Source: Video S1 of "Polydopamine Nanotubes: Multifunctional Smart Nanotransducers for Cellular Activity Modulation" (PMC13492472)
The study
The authors make hollow nanotubes of polydopamine, characterise their physical and chemical properties, and test how they interact with cultured cells, including under near-infrared light or ultrasound.

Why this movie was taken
It belongs to the ultrasound calcium imaging set. Human glioblastoma U87 MG cells were loaded with the calcium dye Fluo-4 AM (green, brighter when intracellular calcium rises). This movie should be the condition with ultrasound alone and no nanotubes; the companion Video S2 has ultrasound plus nanotubes (50 µg/mL). Single panel, confocal, 10× objective. Ultrasound: 1 MHz, 1 W/cm², 0.5 Hz bursts, 10% duty cycle. The methods give one image every 10 s for 30 min, with ultrasound starting 5 min into the recording and, for the same protocol, ending at 25 min. The file has 326 frames, more than that schedule gives, so the time per frame is unsure. No clock or ultrasound marker is noted in the frames. Scale bar 500 µm.

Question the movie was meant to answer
Does intracellular calcium change in these cells during the recording, and if so, when and in which cells?

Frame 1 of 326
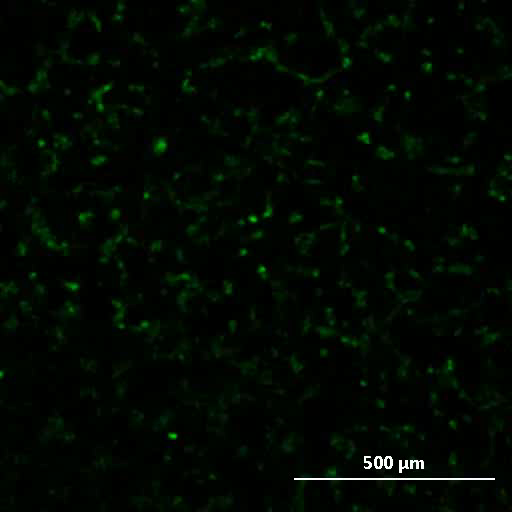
These U87 MG glioblastoma cells are most likely at rest, holding cytosolic calcium low before ultrasound begins. In cells generally, resting calcium is near 100 nM, thousands of times below the level outside, because pumps push it out across the plasma membrane or into the endoplasmic reticulum. Opening membrane channels, or IP3 receptors on the reticulum, lets calcium flood back within seconds. Esterases inside the cells trap Fluo-4, which brightens when it binds that calcium.

The experiment asks whether ultrasound pulses alone can trigger such a rise. In other work, ultrasound has opened mechanosensitive channels such as Piezo1; whether that happens here is unknown. Without nanotubes, this is the reference for the companion movie.

At this point most cells give a faint Fluo-4 signal, consistent with low calcium. They lie scattered or joined end to end in strands and arcs around apparently cell-free gaps, as adherent glioma cells often do. A few are much brighter, including a large round one in the close-up. These may have raised calcium, but rounded, thicker or heavily loaded cells would also look bright. Because Fluo-4 is not ratiometric, one frame cannot separate these; only a change within the same cell over time can.

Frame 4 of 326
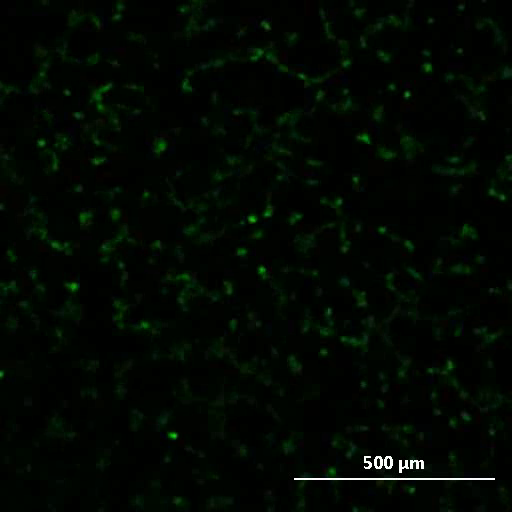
The cells appear to be holding calcium steady: no cell shows a clear Fluo-4 rise, and no signal spreads from one cell to the next along the strands. Most of the brightest cells in frame 1 are still bright, which makes it less likely that they were caught in a brief calcium spike. If images are about 10 s apart, this interval covers roughly 30 s, and an IP3-driven spike in many cell types would have risen or decayed noticeably in that time. Sustained high calcium, heavier dye loading or a rounded, thicker body remain possible.

The large round cell is the exception: it loses about a third of its signal step by step, while the field as a whole loses only about 6%. Calcium being pumped out after a small rise would fit, but bleaching, a focus shift or image compression at the start of the recording could contribute. By the schedule, ultrasound has not started, so this quiet stretch probably serves as the baseline, though it is too short to rule out occasional spontaneous spikes.

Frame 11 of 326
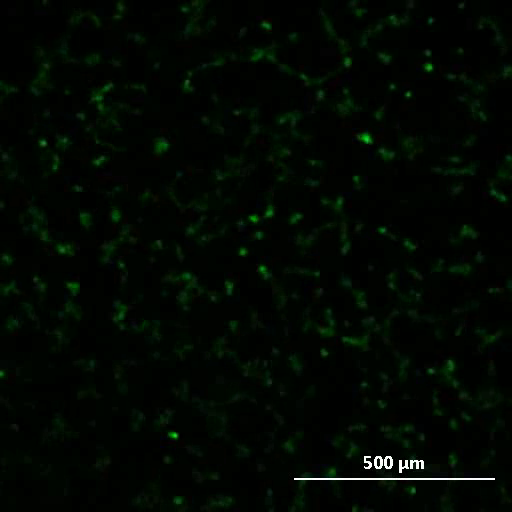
One cell right of centre, beneath the right end of the arc of joined cells, is raising its cytosolic calcium while the rest of the population shows no rise with it. Its Fluo-4 signal stays near its starting level through frame 6, then climbs to about 1.6 times that level by frame 11 and is still rising. The cell does not shrink as it brightens and its total signal grows, so rounding alone would not explain the gain. The compact neighbour just below it stays level, so there is no sign of calcium or a messenger such as IP3 or ATP passing between them.

If images are 10 s apart, the climb so far takes about 50 s, slower than the upstroke of a typical IP3-driven spike. A modest influx or a weak store release outpacing the pumps would fit; a focus shift is less likely because nearby cells do not brighten. By the schedule ultrasound is still off, so the rise is probably spontaneous.

Other cells move the opposite way. A small cell left of centre and below the middle loses more than half its signal, and a compact one at the left dims too. Calcium clearance, dye loss or defocus could each do this.

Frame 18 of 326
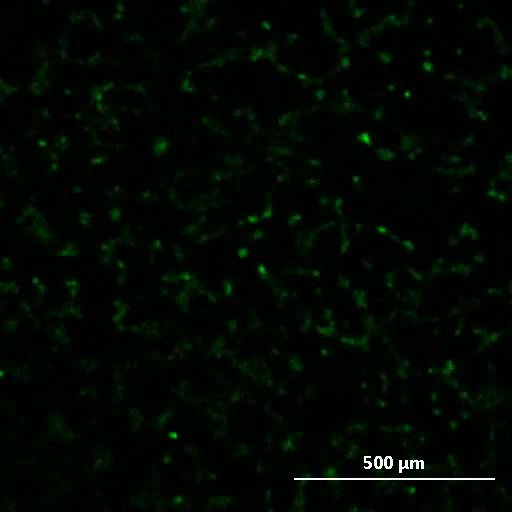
The cell beneath the arc's right end reaches the top of its calcium rise and holds it. Its Fluo-4 signal peaks near frame 13 at almost twice its starting level, then settles slightly lower and remains well above baseline through frame 18, while its lower neighbour stays level. If images are 10 s apart, the climb took about a minute and the plateau has already lasted nearly as long. A brief puff of store release would probably have been cleared by now, so continued influx or a persistent store leak balanced by the pumps is likelier. By either timing ultrasound is still off, so this is activity the cell generates itself.

A compact cell at the left looks fainter and patchier than at frame 11. Its decline now spans several images, so it may be real, through falling calcium, dye loss or flattening, but its faint signal cannot separate these.

No wave travels along the strands. The population baseline remains quiet, although the baseline now includes at least one active cell.

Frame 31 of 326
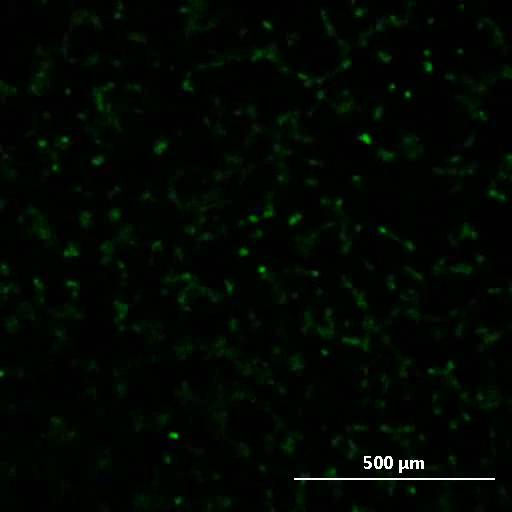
The cell beneath the arc's right end keeps its calcium raised and only begins to let it fall. Its Fluo-4 signal stays near its plateau through about frame 28 and is slightly weaker by frame 31, still about half again its starting level. A plateau of one and a half minutes or more favours sustained influx or leak against the pumps over a single burst of store release.

A second cell, near the centre of the field to the right of a short strand, brightens about one and a half times between frames 23 and 25 and is still raised at 31. A modest calcium rise would fit, though a change of shape or focus could look the same. The two cells lie apart and their rises start at different times, and nothing spreads along the strands, so they probably act independently.

The field as a whole dims slowly and steadily, as bleaching or dye loss would produce. At 10 s per image, ultrasound would be starting about now; if the 326 frames span 30 minutes, it is still over two minutes away. By either timing these rises began before it.

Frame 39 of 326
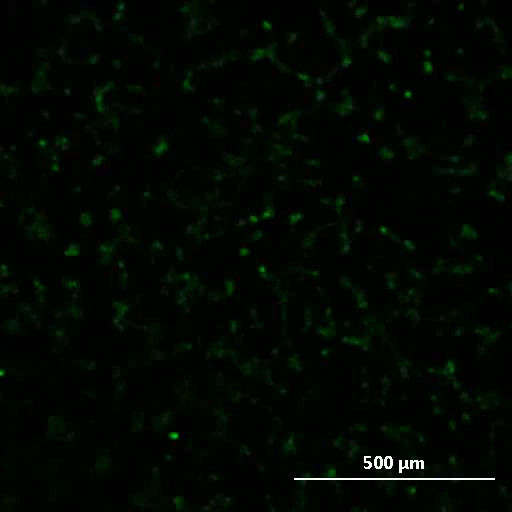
The cell beneath the arc's right end now brings its calcium down, ending its long rise. Its Fluo-4 signal falls steadily from frame 31 to about its starting level by frame 39, over roughly 45 to 80 s. Pumping into the reticulum or out of the cell, once the influx or leak had weakened, would account for this. The fall in place, with no drop in its lower neighbour, favours a regulated transient over a focus shift. The second, more central cell that brightened near frame 25 also returns to about its earlier level.

No shared rise replaces them, and nothing travels along the strands. At 10 s per image, ultrasound would have been on for about 80 s, or roughly 40 bursts. In other cells, mechanosensitive channels open within milliseconds and calcium follows within seconds, so a strong, direct response should already be visible. If the 326 frames span 30 minutes, ultrasound is still off and this only lengthens the baseline.

The brightest cell low in the field holds its signal. The cells also keep their positions, so nothing suggests that they are being detached or displaced.

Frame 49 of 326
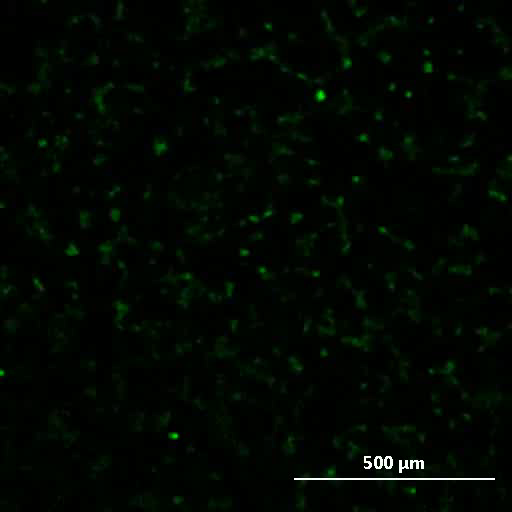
One cell near the upper centre, just below the arc of joined cells, abruptly raises its cytosolic calcium, the fastest and largest relative rise so far. Its Fluo-4 signal is faint through frame 47, then more than triples within a single image and is among the brightest in the field by frames 48 and 49. Dye loading, bleaching or slow rounding could hardly do this within 6 to 10 s; a bright loose cell drifting onto the spot is possible but less likely, since a faint cell already sat there.

Release through IP3 receptors, influx through membrane channels or a membrane breach could each be this fast. Recovery would favour a regulated transient; a breach would probably end in dye loss.

The adjoining strand cells do not brighten, so nothing has visibly spread yet. The cell beneath the arc's right end, whose slow rise ended earlier, stays low. At 10 s per image, ultrasound would have been on for about three minutes; if 326 frames span 30 minutes, it is still off. With one slow rise already seen before ultrasound, this isolated responder cannot separate a spontaneous event from a triggered one.

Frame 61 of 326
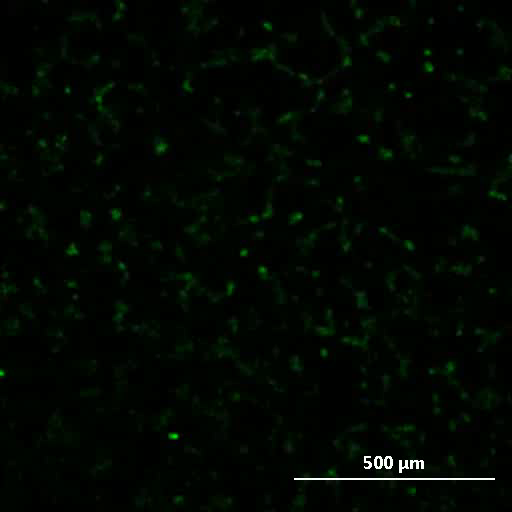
The responding cell below the arc brings its calcium back down, completing what looks like a single transient. Its Fluo-4 signal stays high through frame 51, drops sharply by frame 53, then fades more slowly until a faint cell remains at frame 61. Fading in place argues against a loose cell drifting through. Pumps returning calcium to the reticulum or out of the cell probably drive this recovery. A regulated transient now seems likelier than a lasting membrane breach, though dye leaking through a breach that resealed could look similar.

The strand joining this cell's neighbours becomes somewhat easier to see from frame 51, but the gain is close to flicker and no advancing wave appears, so spread of calcium or IP3 remains unproven.

Under either timing ultrasound should now be on: for about five minutes at 10 s per image, or since about frame 55 if the movie spans 30 minutes, which would make this transient spontaneous. Neither reading shows a population-wide rise so far.

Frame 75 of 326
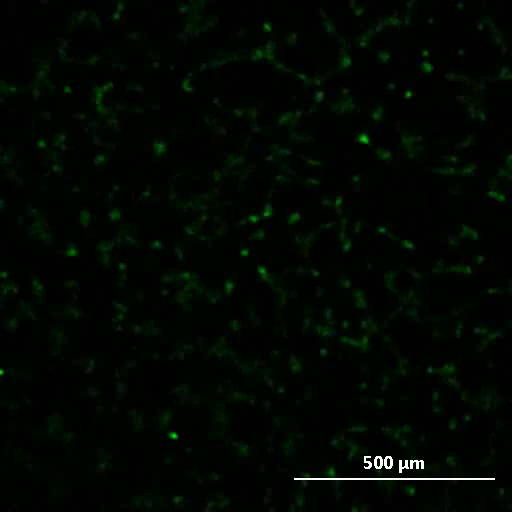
The cell beneath the right end of the arc of joined cells raises its cytosolic calcium a second time. Its Fluo-4 signal has been low since its first rise ended, stays level to about frame 68, then climbs by roughly two thirds to frame 75, while the compact neighbour just below it stays level. The climb takes roughly 40 to 70 s depending on the frame interval, as slow as its first and far slower than the single-image jump at frame 48. A modest influx or weak store release could do this. The total signal grows while the cell keeps its size, so rounding alone is a poor explanation, though a focus shift in this one cell is not excluded.

The abrupt responder below the arc shows no second transient. Several strands look more continuous, but this sharpening is widespread and probably an image effect rather than calcium spreading.

Ultrasound is on by either timing, for about two minutes at the least, and the population still shows no shared rise, which argues against a strong, direct response in most cells. Because this cell rose in much the same way before ultrasound, its second rise does not need the bursts.

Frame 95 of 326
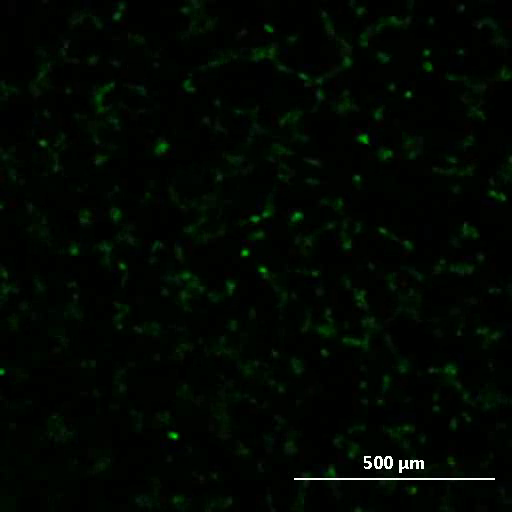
One compact central cell raises its cytosolic calcium modestly and holds it there. Its Fluo-4 signal is moderate through frame 80, gains about half again by frame 82, and is still high at frame 95, while its nearest neighbours change little. Most of the rise takes only two images, about 10 to 20 s, fast enough for store release or channel opening; the plateau of more than a minute then suggests continued influx or slightly impaired clearance. The cell is small and round, though, so further rounding or a focus shift could give the same signal.

The cell beneath the right end of the arc stays bright, so its second rise has reached a plateau much as its first did, though it has begun to weaken.

Several compact cells at the left dim, perhaps through dye loss or bleaching. Ultrasound should by now have been on for about four to eleven minutes, yet no wave or shared rise appears; any responses remain isolated, and nothing yet ties them to the bursts.

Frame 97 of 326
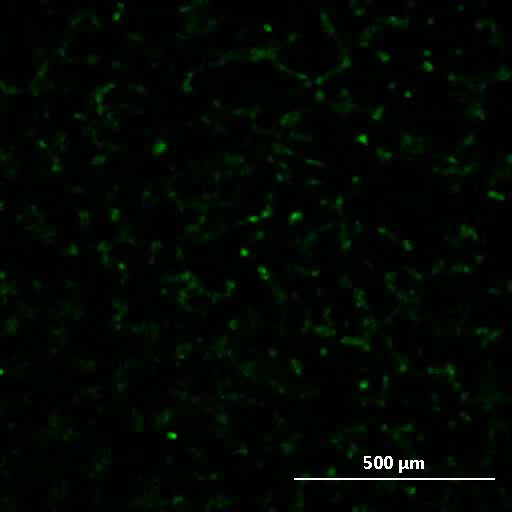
A second cell abruptly raises its cytosolic calcium, this time low in the field and right of centre. Its Fluo-4 signal is faint at frames 95 and 96, then more than triples to be among the brightest nearby at frame 97, so most of the rise takes no more than about 6 to 10 s. The whole picture is refreshed at frame 97, changing many faint outlines, but no other cell gains nearly as much.

Such speed resembles the abrupt onset below the arc and would fit IP3-receptor release or sudden channel influx, perhaps amplified by calcium-induced release. A membrane breach, or a loose bright cell settling there, is still possible; recovery in place would favour a regulated transient.

Nearby cells do not brighten with it, so no spread is visible. Unlike the first abrupt transient, this one falls within the scheduled ultrasound period under either timing, but one isolated responder after several minutes of bursts could equally be spontaneous. The compact central cell stays bright.

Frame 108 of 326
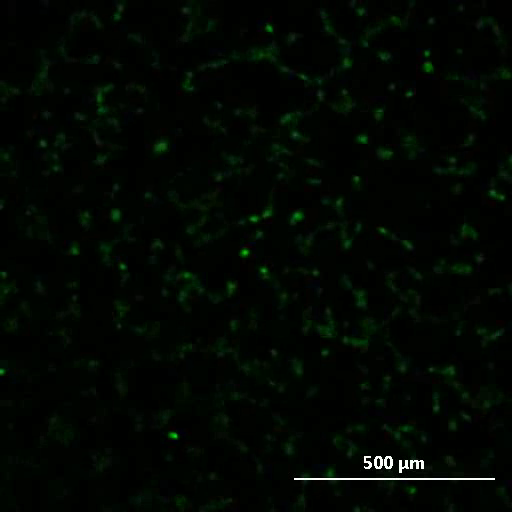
The second abrupt responder, low in the field, brings its calcium back down, so its rise now looks like a complete transient. Its Fluo-4 signal is still high at frame 99, has lost about half of its gain by frame 103 to 105, and is back at its faint starting level by frame 108, roughly 60 to 110 s after the jump. Pumps into the reticulum and across the plasma membrane would probably account for this, as for the first abrupt responder, which cleared at a similar pace. Fading in place makes a settled loose cell less likely, though dye loss through a resealed breach is not excluded. No neighbour follows, so the event stays within one cell.

The cell beneath the right end of the arc drops from frame 98 and reaches its level before the second rise by about 101. Its second rise is therefore over, ending faster than its first did. The compact central cell stays bright, still without recovery.

Ultrasound should be on throughout, yet the population stays quiet. Two similar abrupt transients, the first possibly before ultrasound, fit occasional spontaneous activity as well as a triggered response.

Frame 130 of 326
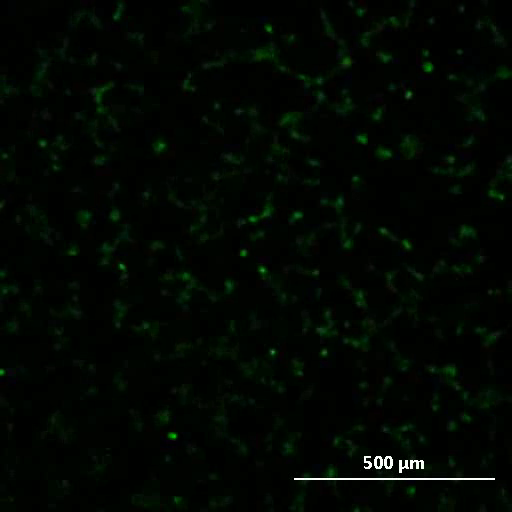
A small cell below the centre of the field raises its cytosolic calcium clearly and is partway through clearing it. Its Fluo-4 signal is faint to about frame 114, then roughly triples by frame 122 and falls to about two thirds of its gain by 130. The climb takes some 40 to 80 s, slower than the two abrupt transients, so influx or gradual store release would fit. The cell's total signal also more than doubles as it brightens, so concentration of dye by rounding is a weaker explanation; a focus change in so small a cell remains possible. Its neighbours do not follow, so the event stays within one cell.

The compact central cell partly gives up its sustained rise: its signal weakens by frame 112, wavers, and is clearly lower at frame 130. Slow return of calcium to the reticulum or out of the cell could explain this, as could bleaching, dye loss or a change of focus. A broad, diffuse cell right of the pair beneath the arc's right end grows slightly more visible, but within the usual flicker.

Over roughly two to four minutes of scheduled ultrasound there is no shared rise or spread along the strands. With cells changing in opposite directions, individual differences in calcium handling seem likelier than a common response to the bursts.

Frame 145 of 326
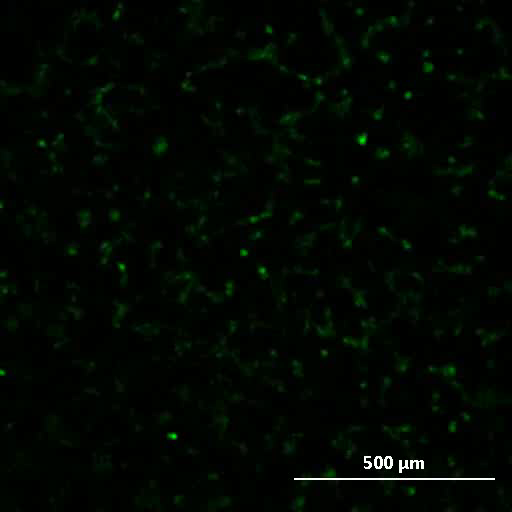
The upper cell of the pair beneath the right end of the arc raises its cytosolic calcium for the third time. Its Fluo-4 signal had returned to its low level after about frame 101; it jumps between frames 130 and 133, within about 17 to 30 s, and climbs further to frame 145, while its lower neighbour does not follow. Three rises with recoveries between them favour reversible calcium handling over a dye leak. The plateau could come from influx, perhaps through store-operated channels that refill the reticulum, though a focus shift remains possible.

The small cell below the centre completes its transient: its signal keeps falling from frame 130 and is back at its faint starting level by about 137. Calcium clearance would fit, as would defocus. Its whole rise and fall took roughly two to four minutes.

Ultrasound should be on throughout, yet there is still no wave or shared rise. The bursts have not changed noticeably, so one cell's renewed rise does not establish that they caused it, and its first rise came before ultrasound by either timing.

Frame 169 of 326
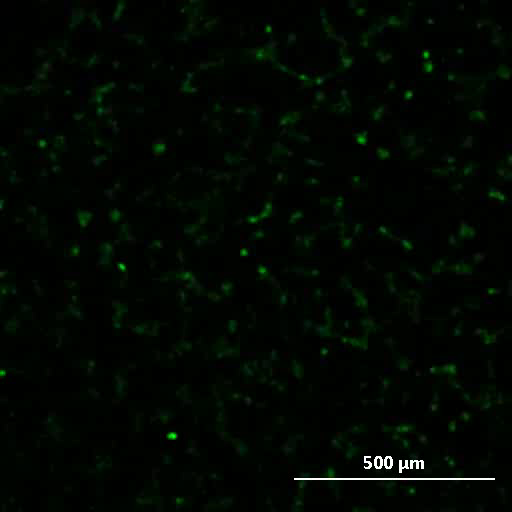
A small cell to the right of the broad, diffuse cell appears to raise its cytosolic calcium briefly and then clear it. Its Fluo-4 signal is faint through about frame 147, climbs to a peak near frame 153 and is nearly lost by 161, so rise and recovery together take roughly 80 to 140 s. Influx or weak store release followed by pumping would fit, though a passing focus change could mimic so small a cell's rise.

In the close pair at the upper right, the upper cell starts to brighten near frame 162 and is still climbing at 169, at more than twice its earlier level, while its partner changes little. This is probably another single-cell calcium rise, but its recovery has not been seen. A compact cell at the left behaves more slowly: it has brightened in steps since about frame 93 and now stands near three times its earlier signal, which a slow influx or poor clearance could produce. The cell beneath the arc's right end gradually dims from its plateau, consistent with slow, incomplete calcium clearance.

At 10 s per image, ultrasound would have stopped near frame 151; at 30 minutes total, it is still on. The population shows no shared change around frame 151, so these scattered events do not reveal an ultrasound effect.

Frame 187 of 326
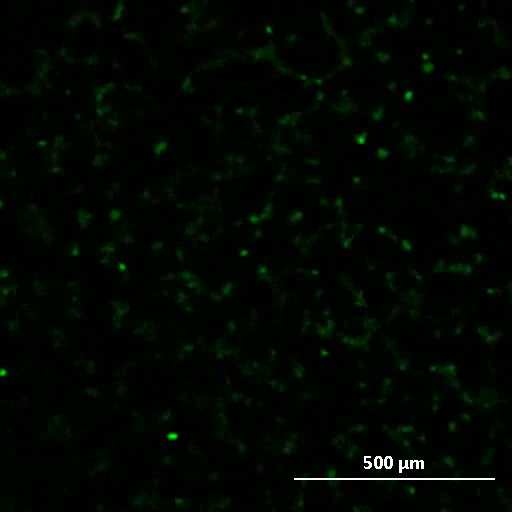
The upper cell of the close pair at the upper right now lowers its calcium, completing the rise left open at frame 169. Its Fluo-4 signal stays high through about frame 172, weakens by 178 and is much fainter by 187, while its partner changes little. That decline takes roughly a minute or more, slower than the recovery of the frame 97 responder. Pumping against a lingering influx or store leak would fit; a change of shape or focus in so small a cell remains possible.

The cell beneath the arc's right end wavers but keeps most of its signal, so its clearance remains incomplete. The compact central cell is fainter again, through slow clearance or dye loss.

At 10 s per image, the recording has now passed the stated 30 minutes, so either images were closer together or it ran longer. With a 30-minute total, ultrasound is still on, and the cells show no shared rise or spread.

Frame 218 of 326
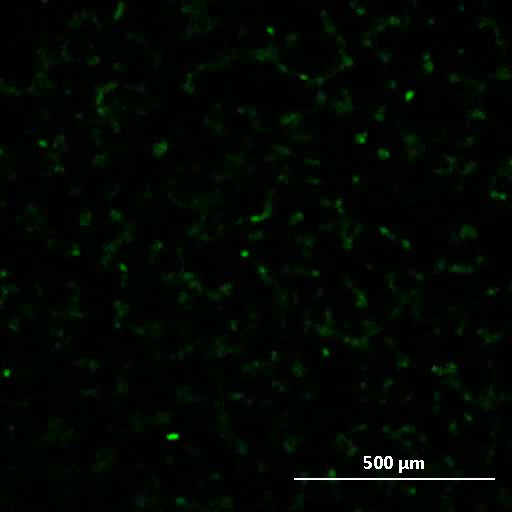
A small cell at the upper right, below and to the left of the close pair, slowly raises its cytosolic calcium. Its Fluo-4 signal was already creeping up before frame 187 and gains another quarter by about frame 210, reaching nearly twice its earlier level and holding there at 218. Its total signal grows with its brightness, so a slow influx or leak outpacing the pumps would fit, although the cell also looks larger and a shape or focus change could contribute. The close pair beside it does not brighten, so the change is its own.

The cell beneath the arc's right end continues its incomplete recovery, its signal weaker by frame 218 than at 187; continued pumping would fit, though bleaching or dye loss could contribute. A compact round central cell, probably the one that had been fading, regains some signal by about frame 203 and keeps it through 218.

The bright cell at the left margin creeps inward by roughly 10 µm, while most others move much less. Over three to five minutes this is fast for adherent glioma migration, so it is probably rounded and loosely attached; its brightness may partly reflect that shape.

If the recording lasts 30 minutes, ultrasound has been on for about 15, yet no abrupt transient, wave or shared rise is evident here.

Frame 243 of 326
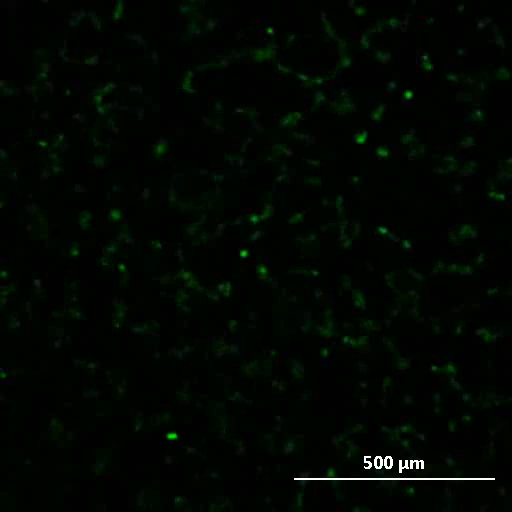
The bright cell at the left margin loses more than half of its Fluo-4 signal between about frames 225 and 243, while the population shows no shared change. The cell also shifts back toward the edge by about 7 µm, but it stays visible and was brighter when it sat even closer to the edge earlier, so cropping does not explain the loss. Falling calcium would fit; lifting out of focus is also plausible for a cell that moves to and fro and is probably only loosely attached. Its earlier inward creep was not sustained migration.

The cell beneath the arc's right end stops fading and keeps a moderate signal, so its influx and pumping may have settled into balance, although a rounded body alone could look as steady. The small upper-right cell that had brightened weakens slightly from its plateau. A small cell just below the compact central one becomes somewhat brighter and rounder from about frame 225; a slight calcium rise is possible, but rounding would concentrate the dye in the same way.

If the recording lasts 30 minutes, ultrasound has been on for about 17 and would stop near frame 272. Continued bursts have produced no visible cumulative response across the population.

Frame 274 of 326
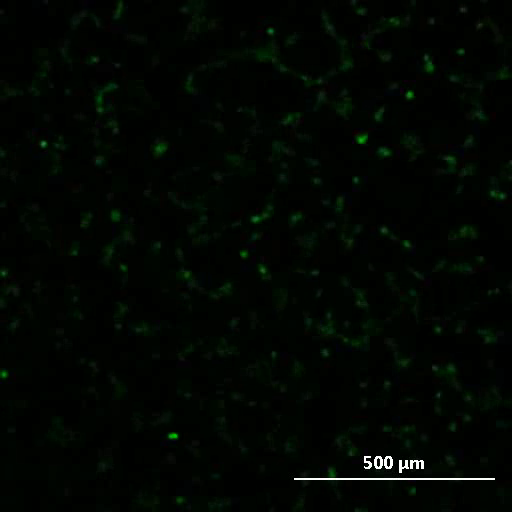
The population keeps cytosolic calcium low, with no abrupt transient, wave or shared Fluo-4 rise over roughly three to five minutes. The compact central cell gradually loses the signal it had regained by frame 203 and is clearly weaker at frame 274. Slow pumping of calcium out of the cytosol would fit this second decline, though bleaching or dye loss would look the same. The compact cell at the left that had brightened over many minutes returns to about its starting level, and the small upper-right cell fades by about a quarter. The small cell just below the central one keeps a moderate signal, so its earlier change does not build into a calcium response. The cell beneath the arc's right end holds steady.

The bright cell at the left margin goes the other way and regains much of its signal while hardly moving. Because it recovers in place, bleaching or dye loss cannot explain its earlier dimming; a calcium fall and return, or a passage out of and back into focus, remains.

If the recording lasts 30 minutes, ultrasound stopped near frame 272. The cells show no immediate shared fall, as expected if the bursts were not holding calcium up across the population, but two images are too few to judge recovery.

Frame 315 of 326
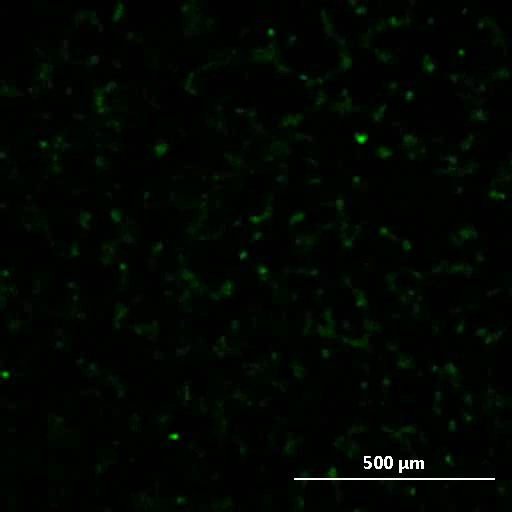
The cell beneath the arc's right end slowly brightens again, its fourth rise in cytosolic calcium, while the population stays low. Its Fluo-4 signal edges up from about frame 281, wavers near 300 and is strongest from 308 to 315, while its lower neighbour stays nearly level. A small influx or store leak outpacing the pumps would fit, as for its earlier rises.

A small, faint cell at the upper right, beyond the close pair, brightens faster: its signal more than doubles between frames 298 and 301, over about 17 to 30 s, and holds to frame 315. Store release or channel opening followed by continued influx is possible; so is a shape or focus change. The other small upper-right cell, which was bright at frame 274, wavers and then dims by 308 to 315, through calcium clearance, dye loss or defocus, so neighbouring cells change in opposite directions. The compact central cell weakens a little further.

On either schedule ultrasound should now be off, for about four minutes if the recording lasts 30 minutes. If so, these rises do not need ongoing bursts, which favours the cells' own calcium fluctuations, though a delayed effect is possible. No shared fall or rebound follows the scheduled end, so the bursts were probably not sustaining calcium across the population.

